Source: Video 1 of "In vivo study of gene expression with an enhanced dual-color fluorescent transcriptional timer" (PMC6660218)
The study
The authors build transcriptional reporters for living Drosophila from a short-lived green and a long-lived red fluorescent protein, with added sequences that boost translation, and test what the pair can report about when and where signalling pathways are active.

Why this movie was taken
It compares the two reporters live in one embryo (w; STAT::edGFP/STAT::eRFP). Both are driven by the same STAT response element, inserted at the same genomic site, and carry a nuclear localisation signal. Green is destabilised superfolder GFP (matures in about 0.1 h, half-life about 2 h); red is stable TagRFP (matures in about 1.5 h, half-life about 20 h). Single panel: a maximum-intensity projection of the middle 120 µm of the embryo, light-sheet microscope, 20x lens, room temperature, 2 µm between slices, one stack every 10 min. The caption gives stages 13 to 17, when the somatic muscles contract. Printed clock 20 to 990 min in the usable frames; scale bar 100 µm. The embryo's orientation is not stated.

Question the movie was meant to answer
Where and when does each reporter's signal appear and change during embryonic development, and how do the two colours compare?

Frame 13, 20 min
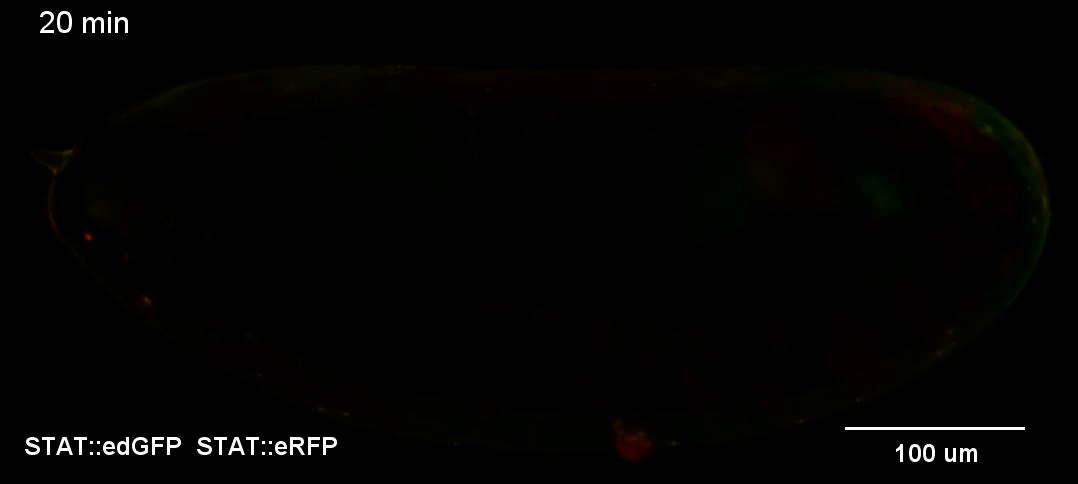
This living Drosophila embryo patterns its tissues partly through JAK/STAT signalling. Unpaired ligands bind the receptor Domeless, the kinase Hopscotch phosphorylates Stat92E, and Stat92E dimers enter the nucleus and switch on target genes. Here they also drive both reporters from the same element. Because edGFP matures within minutes and decays over hours, it should follow recent transcription. eRFP matures more slowly and persists, so it should lag behind and then accumulate as a record of past activity. The movie tests whether the pair can separate new, continuing and finished signalling as organs form.

At 20 min the embryo has little of either reporter, and internal signal shows only after strong brightening. A few faint edGFP patches lie inside, the clearest a compact one toward one end, with little matching eRFP. That fits recent promoter activity whose eRFP has not yet matured, perhaps in developing gut, though no organ is resolved. A weak eRFP-rich patch beside another edGFP patch, and an eRFP-rich band of tissue just inside the rim at the same end, could be older expression or autofluorescence. The thin rim signal itself probably includes eggshell autofluorescence, so I would not read it as STAT activity. The nub at the opposite end resembles the micropyle, making that end probably anterior. The stage cannot be confirmed from this frame, and one time point cannot show whether signalling is rising.

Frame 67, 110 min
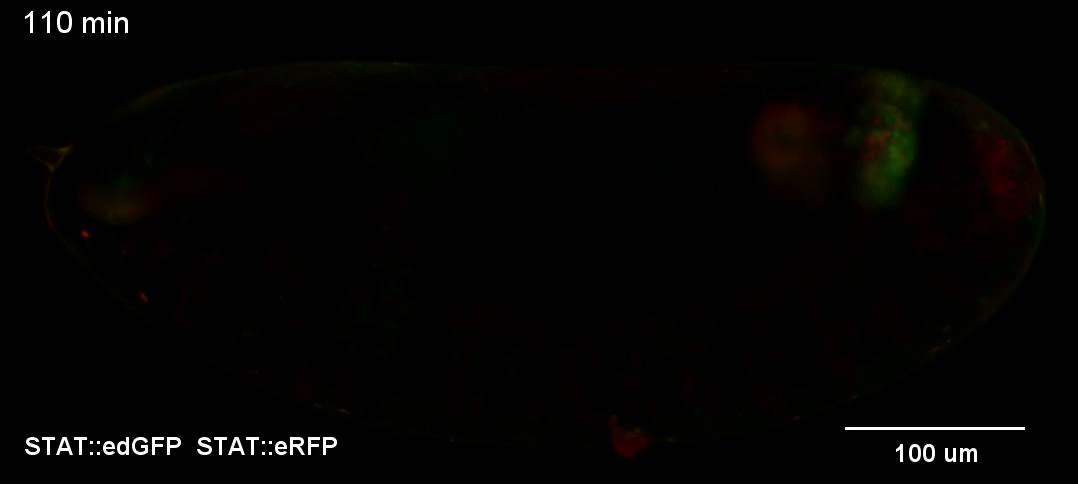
STAT-driven transcription has risen strongly in one posterior tissue (taking the micropyle end as anterior). Its cells formed a compact edGFP patch at 20 min, enlarged slowly until 60 min, then brightened sharply by 80 min, when signal also reached the dorsal side as a band. Resolved eRFP spots appear within that domain by 80–90 min and multiply by 100–110 min. They come about an hour after the patch was first visible, but only 10–20 min after the sharp edGFP rise. eRFP takes about 1.5 h to mature, so these nuclei probably began transcribing before edGFP was bright, or moved into the projected slab already carrying eRFP. Continued edGFP brightening implies ongoing synthesis outpacing its decay. The tissue may be hindgut, or the posterior spiracle primordium, which expresses a STAT reporter in other embryos (PMC4521708).

The neighbouring eRFP-rich mass now carries more of both signals around a dimmer centre, suggesting an epithelial tube with older expression and making yolk autofluorescence less likely. An anterior domain also gains both reporters, perhaps in the foregut, while the edGFP patch beside the eRFP-rich mass fades.

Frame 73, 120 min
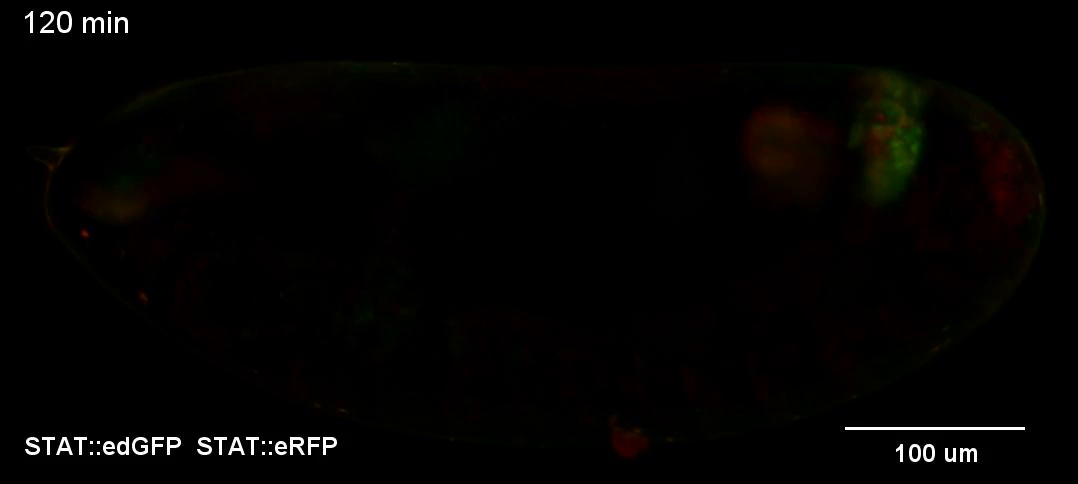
The posterior STAT-active tissue keeps expressing while its cells rearrange slightly. Over this single 10-min step its edGFP climbs by roughly 15%, about the pace of the steps before, so synthesis is still outpacing decay rather than merely balancing it. Its eRFP rises by a similar fraction as earlier product matures. Cell-sized spots, probably nuclei, are now clearer: those richest in edGFP line the posterior edge, and more eRFP-rich ones lie in the core and toward the anterior side. Because both reporters share an element and insertion site, this difference suggests that the core cells switched on earlier or now transcribe less, although cells at different depths overlap in the projection.

Near the dorsal side, an arc of labelled cells now curves around a dimmer centre, and a short flank extends anteriorly. This could be a folding or tubular epithelium, which fits hindgut or spiracle without deciding between them. The neighbouring eRFP-rich mass shifts slightly anteriorly and keeps its dim centre; the anterior domain changes little. On the ventral side behind the head, a few very faint edGFP spots become visible, perhaps the start of another expression site.

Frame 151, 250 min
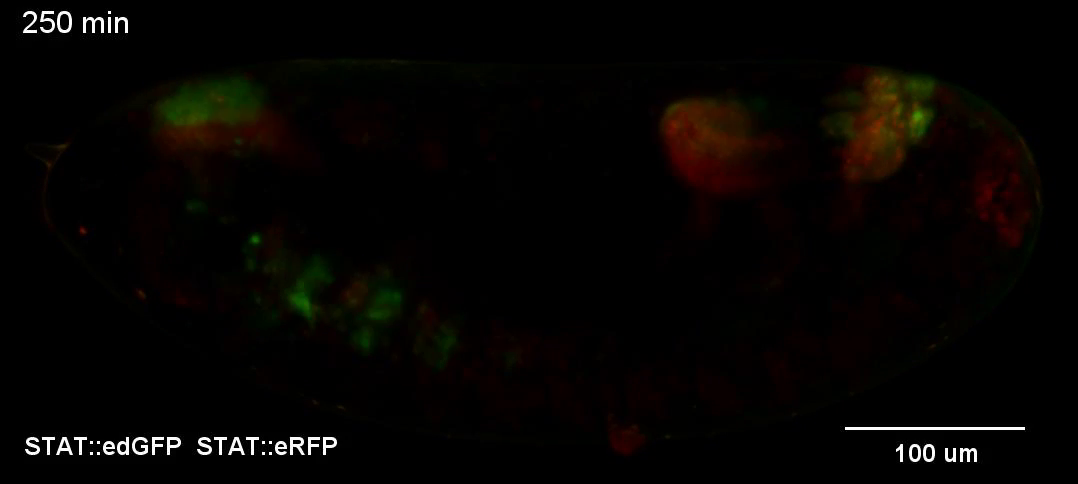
JAK/STAT output switches on in a new ventral region while the older domains carry an increasing record of past activity. Behind the head, the edGFP that was barely detectable at 120 min is clear by 160 min, strongest anteriorly. It then resolves into roughly segmentally spaced clusters, with only scattered eRFP-rich nuclei between them. This is what recent activation should look like, though the cells could be neural, muscle or epidermal. The anterior domain brightens steadily in edGFP and shifts about 50 µm both dorsally and posteriorly, with an eRFP-rich layer beneath; head involution could be carrying foregut or head tissue inward.

The eRFP-rich mass advances about 45 µm anteriorly and becomes a rounded bend trailing a tail, which favours an elongating hindgut. That makes posterior spiracle likelier for the dorsal tissue behind it. There, eRFP comes to dominate the core while edGFP persists in cells along both margins. Stable eRFP would gain on edGFP even under steady transcription, so the shift alone does not prove shutdown.

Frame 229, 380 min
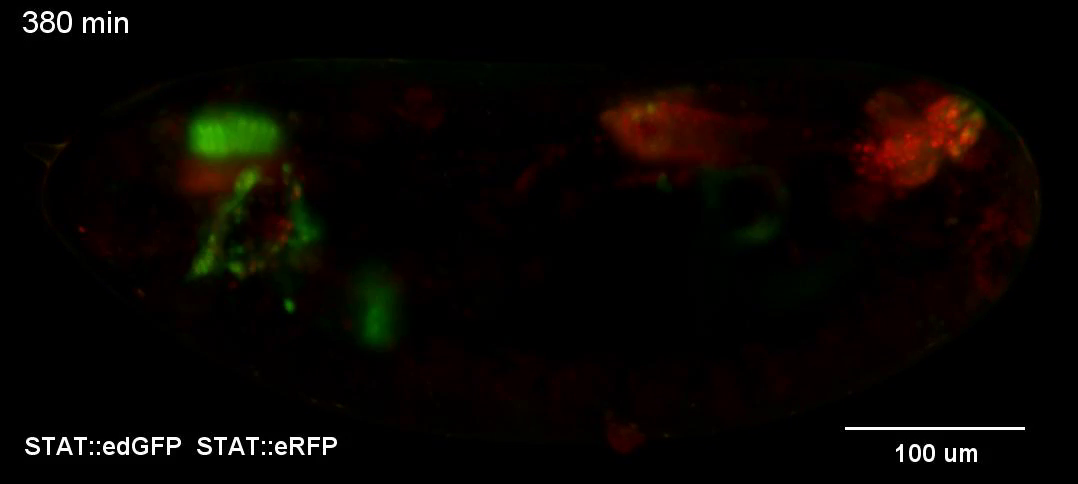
JAK/STAT output is intensifying in the head while its tissues are reshaped. The anterior domain brightens steadily in edGFP, reaching more than twice its 250 min level and rising fastest in the last half hour or so. It compacts into a block with regular dorsoventral striping, probably a row of tall columnar foregut or pharyngeal cells, or pharyngeal muscle. A rise lasting longer than edGFP's half-life means synthesis keeps outpacing decay, although packing could add brightness.

The ventral clusters advance anteriorly and dorsally, the foremost by roughly 50 µm. They join into a triangular frame whose nuclei now include many with eRFP, as expected once the slower reporter matures. This movement fits gnathal tissue in head involution better than trunk nerve or muscle. Behind them, a blurred edGFP block comes into view by 320 min and brightens; its blur leaves its identity open.

The presumed hindgut bend extends about 30 µm anteriorly, stops advancing by about 360 min, and tapers. It and the presumed spiracle become eRFP-dominated. The spiracle's edGFP roughly halves and retreats to its posterior margin while its eRFP keeps rising, so transcription there has probably fallen. A faint edGFP ring beneath the hindgut may be a gut loop newly activating.

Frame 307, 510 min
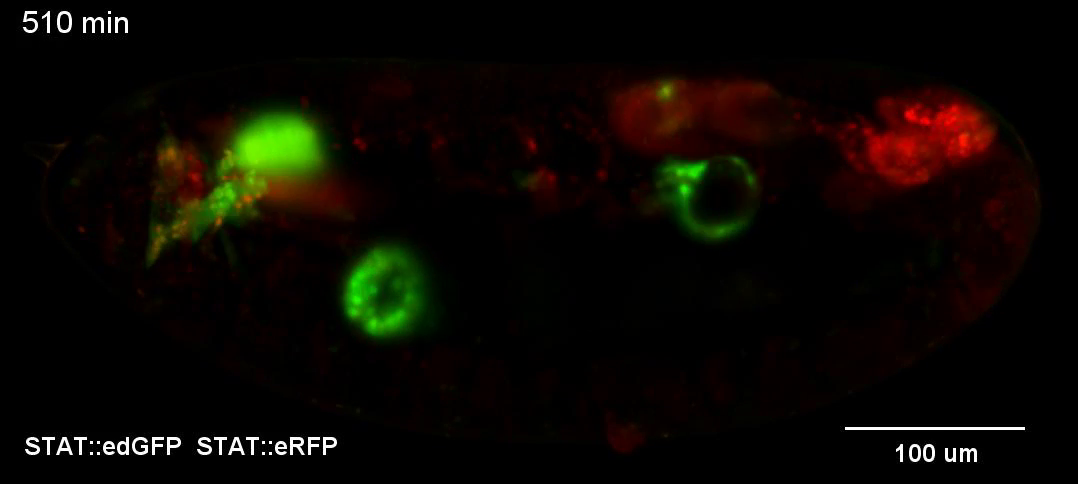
JAK/STAT output is rising in the head block and in what look like gut tubes while it runs down in the presumed spiracle. The anterior block brightens a further half until about 470 min and then levels off near the display ceiling, so later increases there could be hidden. The compact edGFP block behind the head opens by 460 min into a roughly 45 µm ring of nuclei around a dark lumen, so it is an epithelial tube, possibly the proventriculus or a salivary gland. The tube may have rotated toward the viewer, which would add to its brightening. The ring beneath the hindgut stays faint until about 460 min, then gains about fivefold in edGFP by 500 min, with a cell cluster at its anterior edge. That supports the suspected loop, but movement into better focus may have steepened the rise. Both tubes show little eRFP, as expected if most synthesis is recent.

The anterior block moves about 20 µm posteriorly, and an eRFP-rich streak beneath it stretches backward, perhaps the oesophagus behind the pharynx. The gnathal frame collapses into an oblique band, consistent with continuing head involution. The mostly eRFP-dominated hindgut acquires a small edGFP-rich spot at its bend, probably locally renewed activity. The spiracle loses its remaining marginal edGFP but keeps eRFP, strengthening the case that its transcription has largely stopped.

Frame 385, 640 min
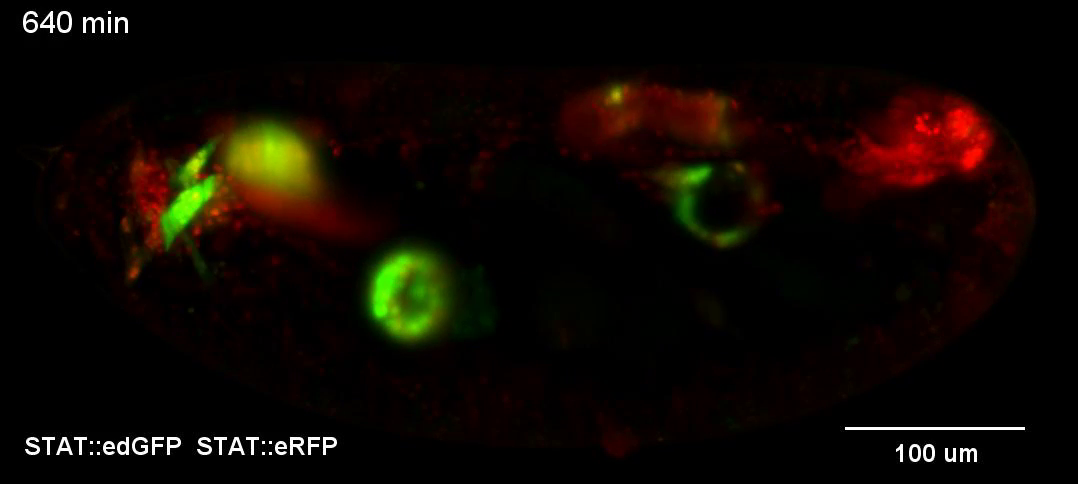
JAK/STAT output is probably easing in the anterior block while it persists in head cells and in the tube behind them. In the block, edGFP dims somewhat as eRFP builds up, most visibly after about 590 min. Accumulation of stable eRFP alone would not lower edGFP, so synthesis has likely slowed, though rotation or depth could contribute.

The oblique band resolves into two smooth spindles, roughly 30 and 45 µm long, strongly edGFP-rich and set among eRFP-rich nuclei. They look like elongating head muscle fibres, so my gnathal reading of the whole band now looks too broad.

The ring moves about 15 µm posteriorly and brightens; eRFP begins to appear on its inner side, and a faint edGFP sleeve emerges behind it by 550 min. With the eRFP-rich streak extending toward it, this favours proventriculus joining oesophagus to midgut over salivary gland.

The presumed hindgut advances about 25 µm. It keeps the small edGFP-rich spot at its anterior bend and gains weak edGFP at its posterior end from about 630 min, possibly renewed activity. The gut ring beside it stays edGFP-rich in its own wall, a separate site about 40 µm away. The spiracle stays eRFP-only.

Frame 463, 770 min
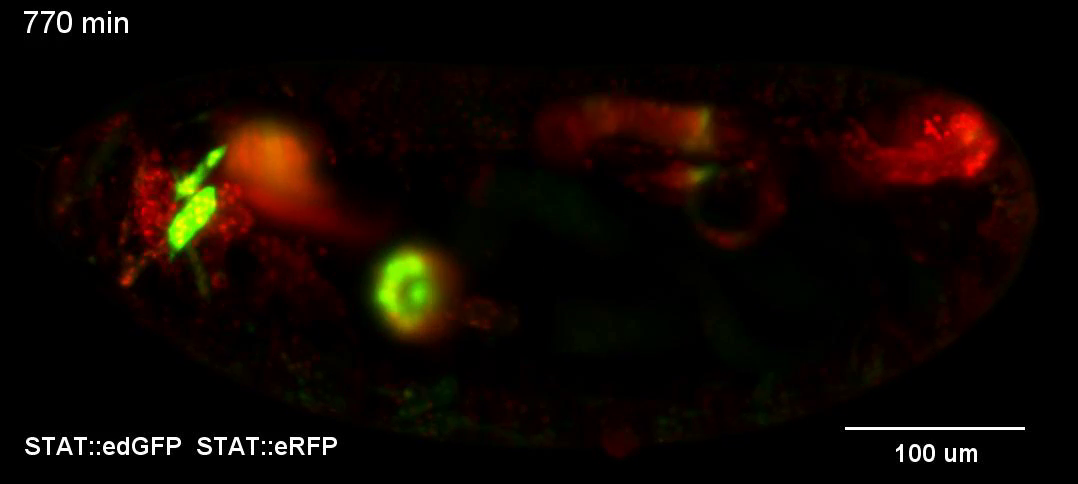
JAK/STAT output is now winding down in the anterior block but holding in the presumed head muscles. The block shifts steadily from edGFP-rich to eRFP-dominated with little movement, and its edGFP falls by an amount roughly compatible with a 2 h half-life and little new synthesis. This strengthens the case for slowed transcription over rotation or depth. The two spindles stay strongly edGFP-rich, so they must keep replacing it. Several nucleus-sized spots containing both reporters now stand out within each, as expected of multinucleate muscle fibres.

The presumed proventriculus keeps a bright edGFP front wall, while its posterior rim gains eRFP and a labelled core becomes distinct in its lumen. The core could be oesophageal epithelium folding inward, as known for this organ. The edGFP sleeve behind it fades, and a small eRFP-rich outline appears there.

From about 700 min the embryo begins to rock: the head muscles shift up and down by about 10 µm and the presumed proventriculus by about 6 µm, perhaps from the first muscle activity. The gut ring's edGFP patch and the hindgut's anterior edGFP spot come and go in alternation with this rocking, so those changes are movement rather than switching. Even so, the ring ends weaker in edGFP. The hindgut keeps a narrow posterior edGFP band, separate from the ring's patch, suggesting localised signalling at two places.

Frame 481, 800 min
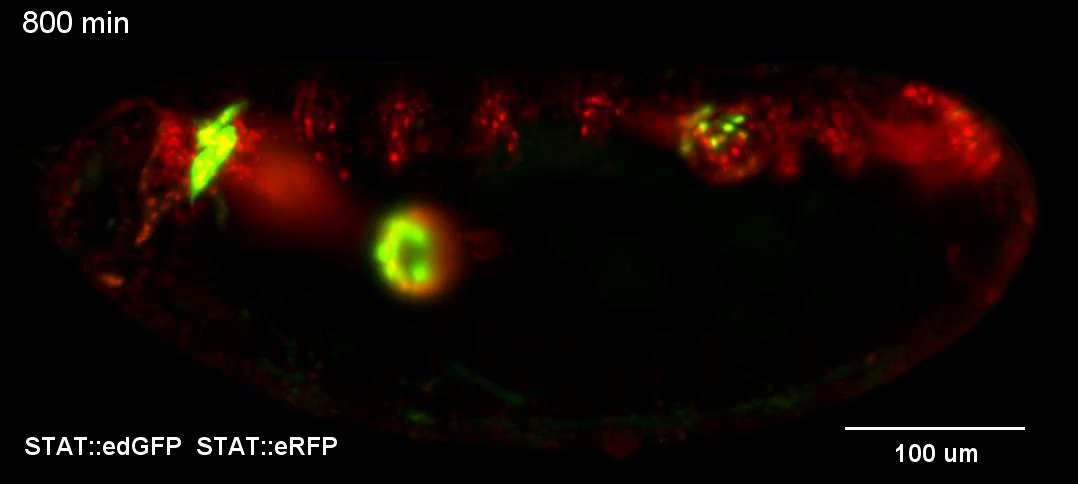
The embryo makes its first large roll inside its eggshell, probably driven by its now contracting somatic muscles. Rocking through 790 min amounts to only several micrometres. By 800 min the paired head muscles have moved about 25 µm and the presumed proventriculus about 20 µm dorsally while the eggshell outline stays put, as expected of whole-body rotation rather than local tissue migration.

Regularly spaced, eRFP-rich clusters of probable nuclei now line the dorsal flank. eRFP needs about 1.5 h to mature, so these segmental cells must have made it earlier and been carried into view. Their scant edGFP suggests finished signalling, perhaps in tracheal or epidermal cells. In the study's surface movie of the same genotype, similar segmental clusters start edGFP-rich and end eRFP-dominated, which supports this. A rounded cluster containing edGFP-bright nuclei replaces the hindgut–ring outline, probably the ring's wall seen from another angle. The anterior block's abrupt dimming likewise need not mean faster shutdown.

The presumed hindgut's anterior edGFP spot was again visible at 780 min and gone by 790 min, consistent with movement in and out of view rather than ended transcription.

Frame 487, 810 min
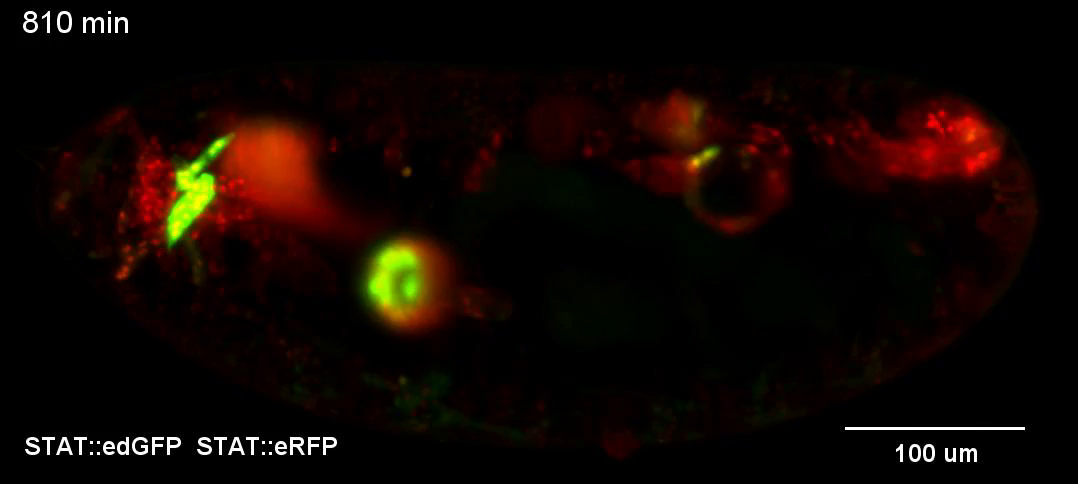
The embryo has rolled most of the way back, so the 800 min view was a passing body movement, probably driven by its newly active somatic muscles. The head muscles and presumed proventriculus both return about 20 µm ventrally inside an unmoved eggshell, while most of the segmental eRFP-rich nuclei leave the dorsal view. Those cells cannot have lost a protein with a 20 h half-life in 10 min.

The anterior block is bright again but still eRFP-dominated. Its dimming at 800 min was therefore a matter of viewing angle, while its slower loss of edGFP still points to reduced transcription. Its eRFP-rich tail now reaches almost to the edGFP-bright ring, strengthening the pharynx–oesophagus–proventriculus reading, and the ring again shows a core in its lumen.

The posterior cluster reopens as an eRFP-rich loop around a dark lumen, with its edGFP confined to a small anterior patch. The hindgut stub dorsal to it keeps a weaker edGFP edge of its own about 25 µm away, so the gut has two separate sites in view. The two muscle fibres look more offset, through contraction or tilt, and both remain edGFP-rich.

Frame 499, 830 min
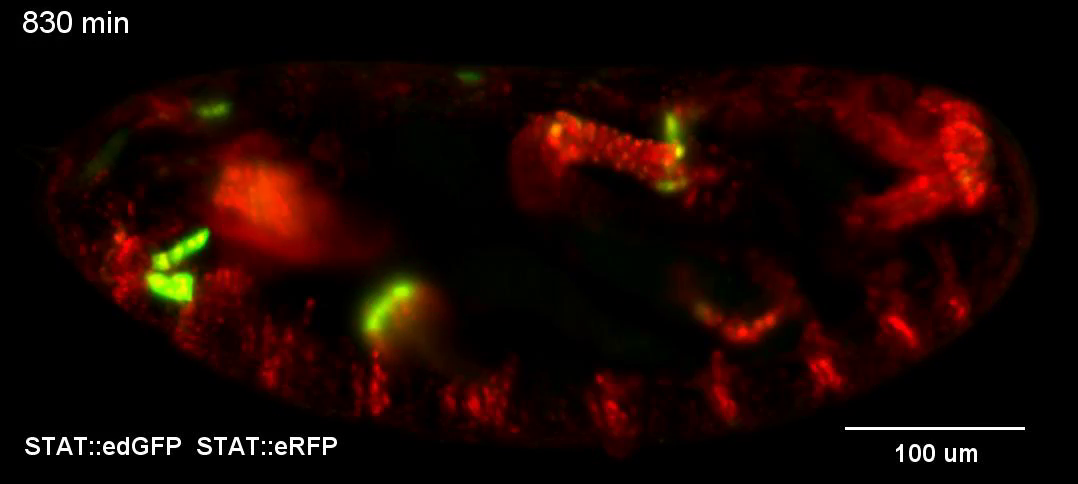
The embryo's muscles are now probably rolling the whole body back and forth and also pulling in the head. At 820 min the head muscles have jumped about 40 µm posteriorly to lie over the almost unmoved pharyngeal block. The lower fibre is bunched, and strings of eRFP-rich spots stretch in front, as expected of a strong head retraction. Segmental eRFP-rich nuclei line the dorsal flank again. By 830 min the muscles have swung about 60 µm ventrally and back to the front of the block, and a segmental row lines the ventral flank instead. It could be the same row or its opposite-side partner, but eRFP matures too slowly for this to be new expression.

The new angle clarifies anatomy. The presumed hindgut is a tube of regularly spaced eRFP-rich nuclei, with edGFP mainly in a transverse band at its posterior end, probably an organ boundary still signalling, and a smaller spot at its anterior bend. The gut ring now lies as an eRFP-rich arc far ventral to that band, so the two are separate. The presumed spiracle resolves into two eRFP-rich arms, as expected of a bilateral pair. The presumed proventriculus shows mainly its edGFP-rich front wall, while the pharyngeal block stays eRFP-dominated. Small edGFP-rich patches appear dorsally in the head, perhaps opposite-side muscles.

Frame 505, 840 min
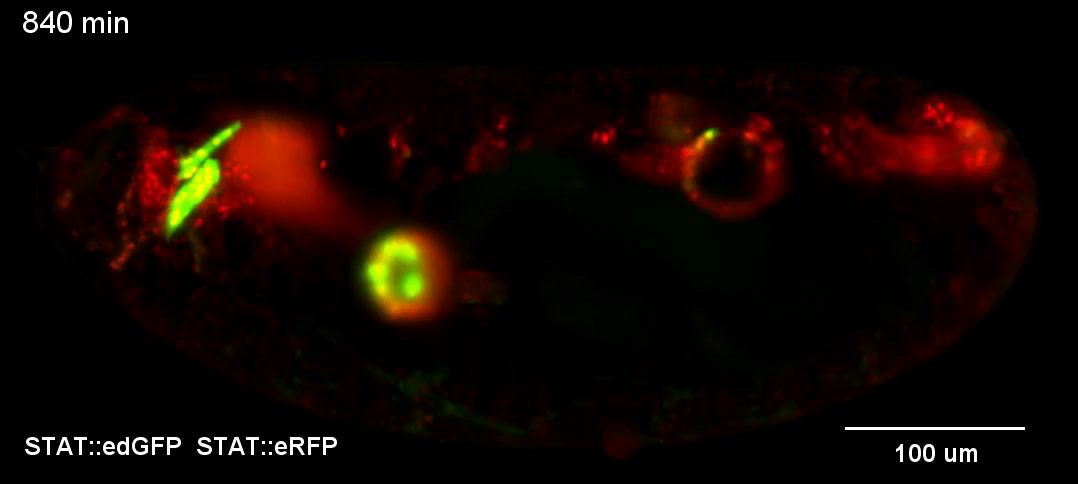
The embryo rolls back the other way, so its contracting muscles are still swinging the body. The head muscles travel about 45 µm dorsally, the ventral segmental row leaves view, and sparse eRFP-rich clusters reappear dorsally. None of this requires new transcription.

The lower head muscle changes from a blunt block about 25 µm long to a tapered spindle nearly 50 µm long, and its partner also lengthens. Relaxation after contraction would do this, though tilt toward the viewer at 830 min could too. Both fibres stay edGFP-rich.

The presumed proventriculus now shows edGFP around most of its ring, with a bright core inside and eRFP toward the rear. Its apparent restriction to the front wall at 830 min was therefore largely viewing angle. The pharyngeal block's eRFP-rich tail again approaches the ring.

The posterior gut loop, seen as a ventral arc at 830 min, probably reappears dorsally as an eRFP-rich ring with an edGFP patch at its anterior edge. This again favours localised gut signalling. The two presumed spiracle arms now overlap.

